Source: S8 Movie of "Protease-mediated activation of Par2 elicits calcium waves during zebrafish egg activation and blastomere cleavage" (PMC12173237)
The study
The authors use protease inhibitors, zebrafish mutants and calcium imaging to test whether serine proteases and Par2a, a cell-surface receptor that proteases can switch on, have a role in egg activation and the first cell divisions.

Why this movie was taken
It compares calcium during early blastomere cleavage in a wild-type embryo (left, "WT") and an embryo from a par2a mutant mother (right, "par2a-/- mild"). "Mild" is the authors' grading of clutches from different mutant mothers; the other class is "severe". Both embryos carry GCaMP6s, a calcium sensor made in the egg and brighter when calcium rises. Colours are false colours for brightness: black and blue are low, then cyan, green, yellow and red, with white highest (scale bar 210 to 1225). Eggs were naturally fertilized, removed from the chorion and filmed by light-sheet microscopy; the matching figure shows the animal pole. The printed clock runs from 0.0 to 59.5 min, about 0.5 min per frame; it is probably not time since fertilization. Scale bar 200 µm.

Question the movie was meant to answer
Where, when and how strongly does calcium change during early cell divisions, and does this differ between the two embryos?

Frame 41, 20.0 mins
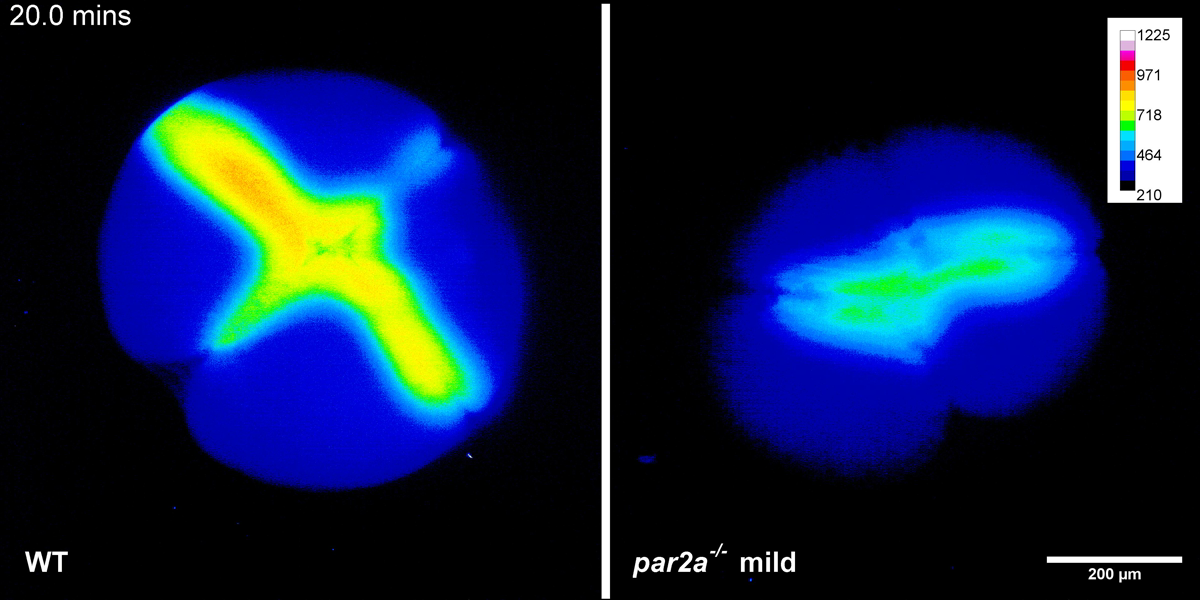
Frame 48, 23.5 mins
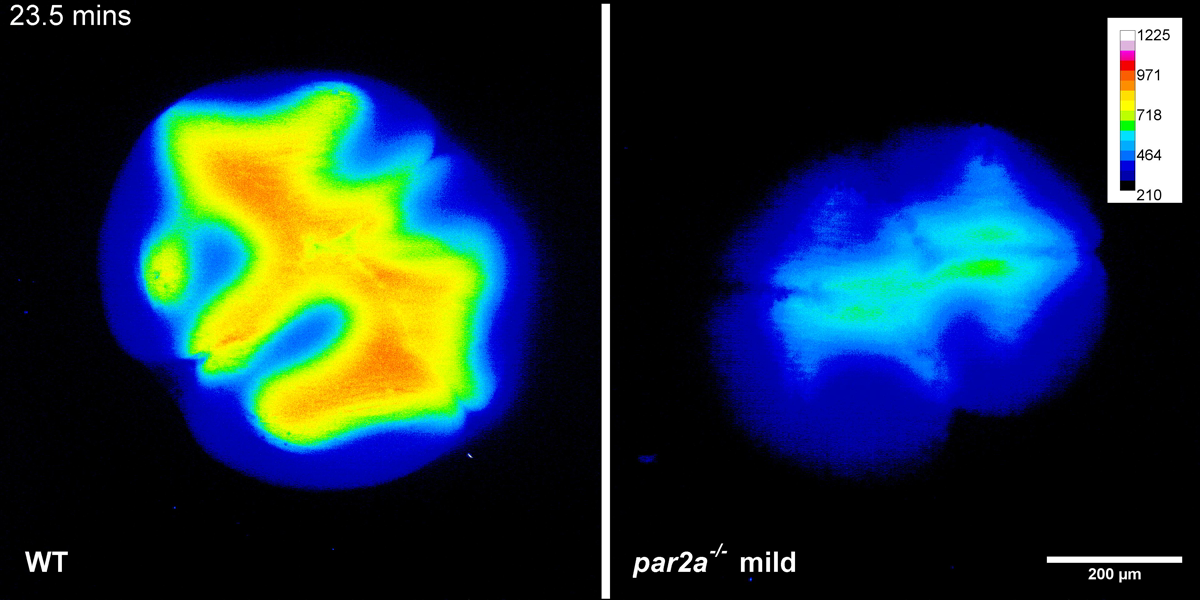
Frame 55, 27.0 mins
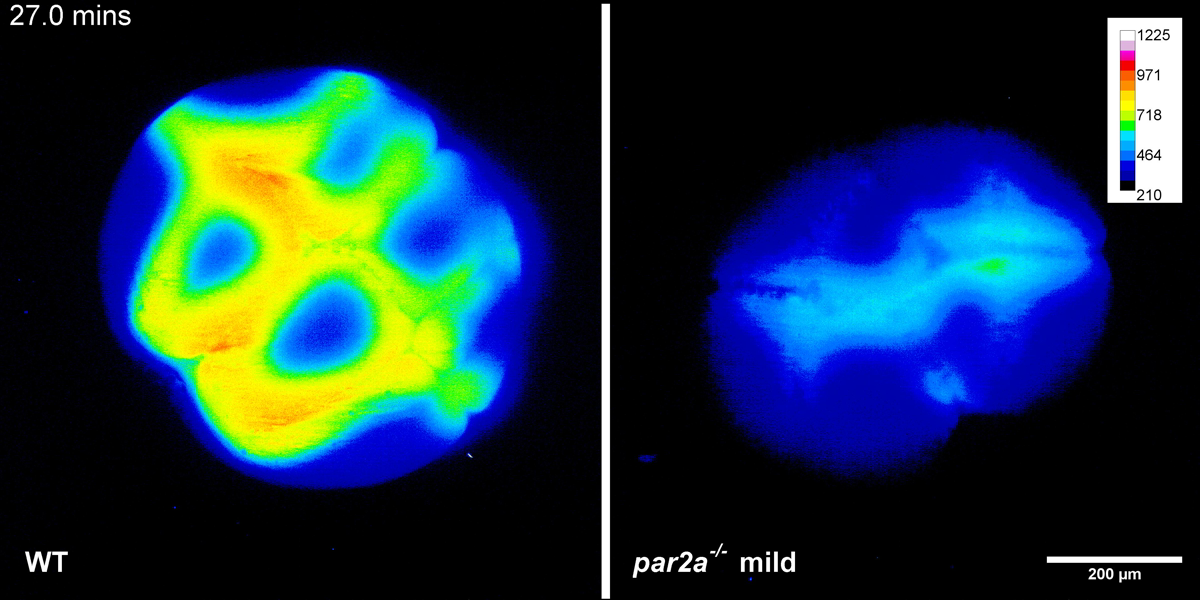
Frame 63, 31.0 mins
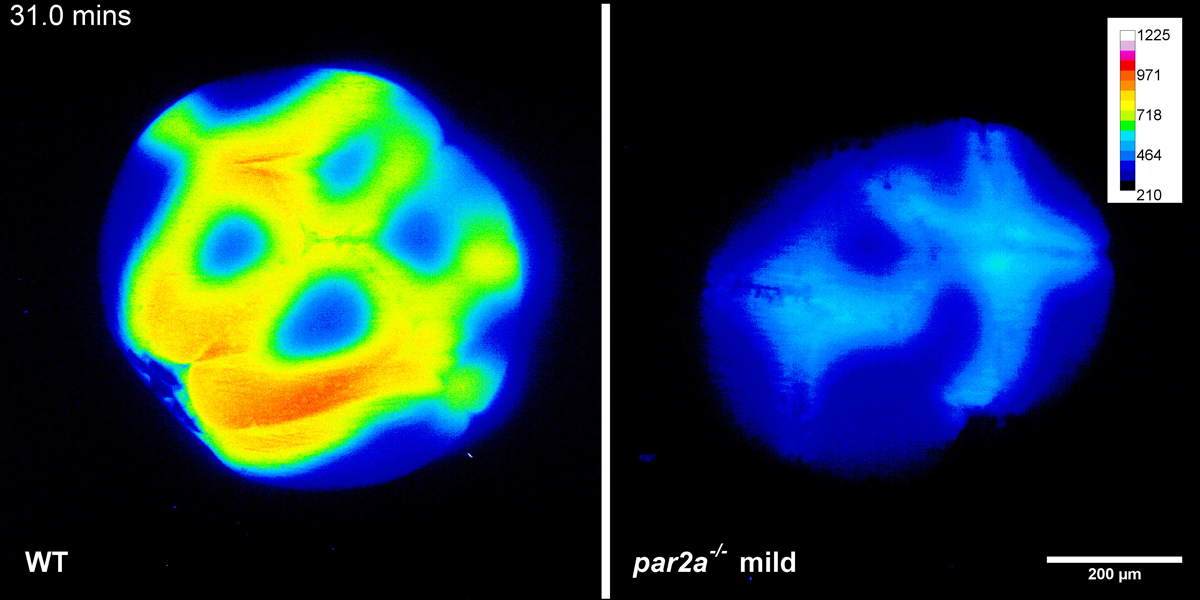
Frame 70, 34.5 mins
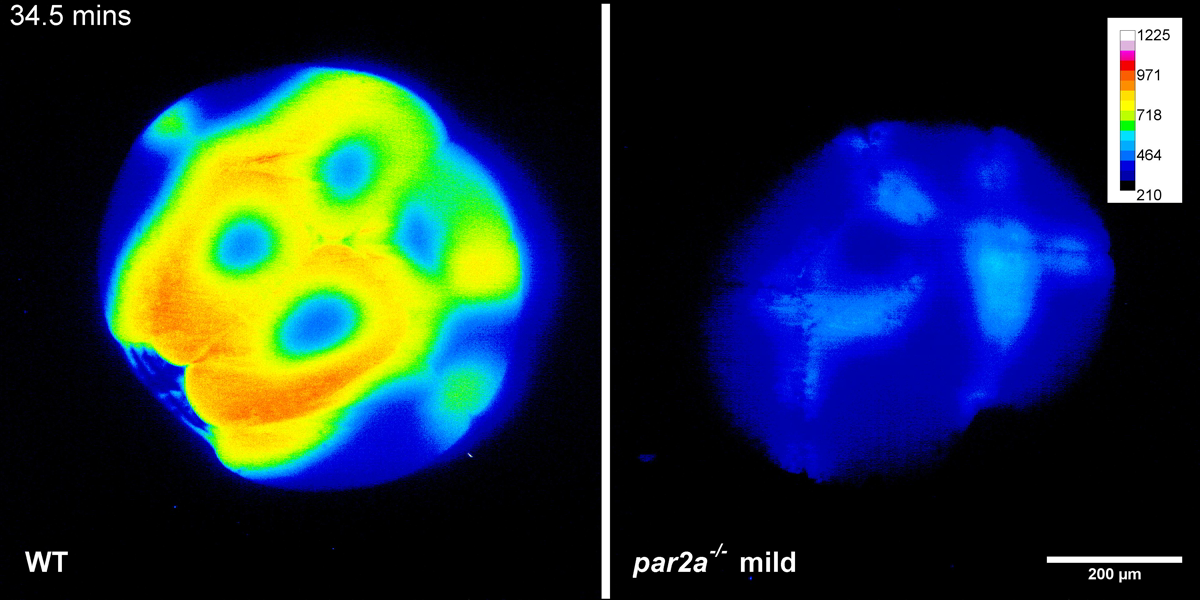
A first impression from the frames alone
Both embryos keep their longest-lasting calcium where second and third furrows meet. In the mutant, a hotspot on one side of the second furrow (20-27 min) stays in nearly the same place, becomes the centre of the third-furrow cross at 31-32 min, and persists as the island to at least 42.5 min. In wild type, the last strong site (700-820 at 59.5 min) is also at a second/third-furrow junction, and a fine bright streak is visible there from about 25 min. The older first/second crossing fades. Shared topology in two embryos of different strength suggests that junction type, not furrow age, favours persistence. Inference: dense ER, overlapping furrow microtubule arrays or slow membrane sealing at these junctions.

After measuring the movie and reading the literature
Lasting furrow calcium does not follow junction type
In one normal and one mutant fish embryo, calcium lasts longest near one meeting point of the second and third cell-division furrows, but the matching meeting point in each embryo fades early, so only 2 of 4 such junctions persist and junction type alone does not explain it.

The first reader saw that the longest-lasting calcium, in a wild-type and a mild par2a-mutant embryo, sits where the second furrow meets a third, and proposed that this junction type favours persistence.

The counterevidence comes first. Each embryo has two such junctions, and one of each pair persists: 2 of 4. In wild type the south-east junction is at 435 by frame 98 and 368 (cell background) at frame 120, while the north-west is at 746 and 759. The older first/second crossing (710, 513) outlives the south-east junction, at every threshold tried from 500 to 700 and mostly when the circles are shifted. In the mutant the right junction stays above 500 until frame 103, the left until 68 and the crossing until 62; near background (460-480) the crossing outlasts the left. Two sister junctions therefore fade early, which meets the reader's refutation criterion.

The sites themselves are real. The mutant hotspot stays within about 10 pixels for over 20 minutes and is focal: above 500 in 62 of 80 frames, against 2-28 at ten other furrow points. This is the best evidence for the reader. The wild-type late site lies near, not exactly on, the north-west crossing, and several other patches remain with it.

The third furrow is not needed to start the mutant hotspot: that place is bright by 11-14.5 min and the third-furrow arm appears at about 21.5 min. That concerns onset, not persistence.

I first explained the pattern by one half of the second furrow being brighter. The added test went against that. Wild-type south-east was brighter early, the mutant sides were nearly equal when third furrows formed, and much of the wild-type south-east half lasts to the end. What remains is patchy decay of ordinary furrow-maturation calcium, cause unknown. Optical loss through tilt or cell rounding cannot be excluded from projections.

Tests the claim needs and that cannot be run: more embryos, a membrane marker, depth, and ER or IP3-receptor labelling. Furrow order is inferred, though Fig 3D's stage labels agree; mutant cleavages are not orthogonal. No other movie shows cleavage calcium. In S9, neither of two apparent second/third junctions gathers Par2a.

The paper's figures stop at 30 min and its text does not compare junctions. The nearest opened work, PMC9688842, reports lasting and unequal furrow voltage signals. With n=2 and failed sister junctions, interest is low.

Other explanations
1. Optical or geometric loss at the fading junctions (tilt, rounding, overgrowth in a projection). For: WT outlines shift after frame 82 as SE fades, frame-to-frame change is high at frames 83-105. Against: background is not lost on the WT right side, and the mutant split is present by frame 70. Not decidable without depth data. About 20%.
2. Junction type favours persistence (reader), with a second factor blocking it at the sister junctions. For: the longest-lasting site of both embryos is at (mutant) or near (WT) a second/third junction, and the mutant one is focal. Against: 2 of 4 fail; onset precedes the third furrow. About 12%. The unconditional form meets the reader's own refutation criterion.
3. One half of the second furrow is simply brighter. For: WT NW is ahead at frames 30-41. Against: reversed in WT at frames 1-20, nearly equal in the mutant at 38-44, and SE inner furrow and third arm last. About 5%.
4. Fixed crease or bright membrane (WT streak only). Not excluded for the streak; broad calcium surrounds it. About 3%.
5. Bleaching, repeated frames or saturation: background low decile ends where it began (368, though it rises to 432-495 at frame 70 as furrows fill the box), every frame pair differs, junction ROI means stay below 1000. Rejected.

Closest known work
Nearest opened: PMC9688842 (passages), ASAP1 voltage sensor in zebrafish cleavage: furrow signals outlast cytokinesis, the centre furrow stays active into the next division, and one half-furrow (P1) is stronger. Same: lasting, spatially unequal furrow signals. Differs: voltage, not calcium; no junction-class lifetimes in the passages read.
PMC12173237 (source, opened): same embryos, furrow calcium and its weakening; no junction lifetimes.
PMC2686166 (passages): furrow microtubule array; no calcium passage found.
Leads not opened: Chen et al. 2017 and Lee et al. 2003, cited in those papers; five searches did not find them.
Left as new: only the description that calcium decays unevenly between sister junctions, in 2 embryos.

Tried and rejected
ROI placement and threshold: shifted centres and five thresholds keep NW far above SE in WT; in the mutant right outlasts left at all thresholds, but shifted ranges touch (90-108, 61-92) and at 460-480 the first/second crossing outlasts left. Half-furrow lateralisation: tested with 11 points per embryo and rejected as the main account. Par2a build-up in S9: rough colour-index ranks 1.6-3.5 at two second/third junctions, up to 5.9-6.7 at two other furrow sites; bright vesicle-like spots and a slightly different lookup table limit this.

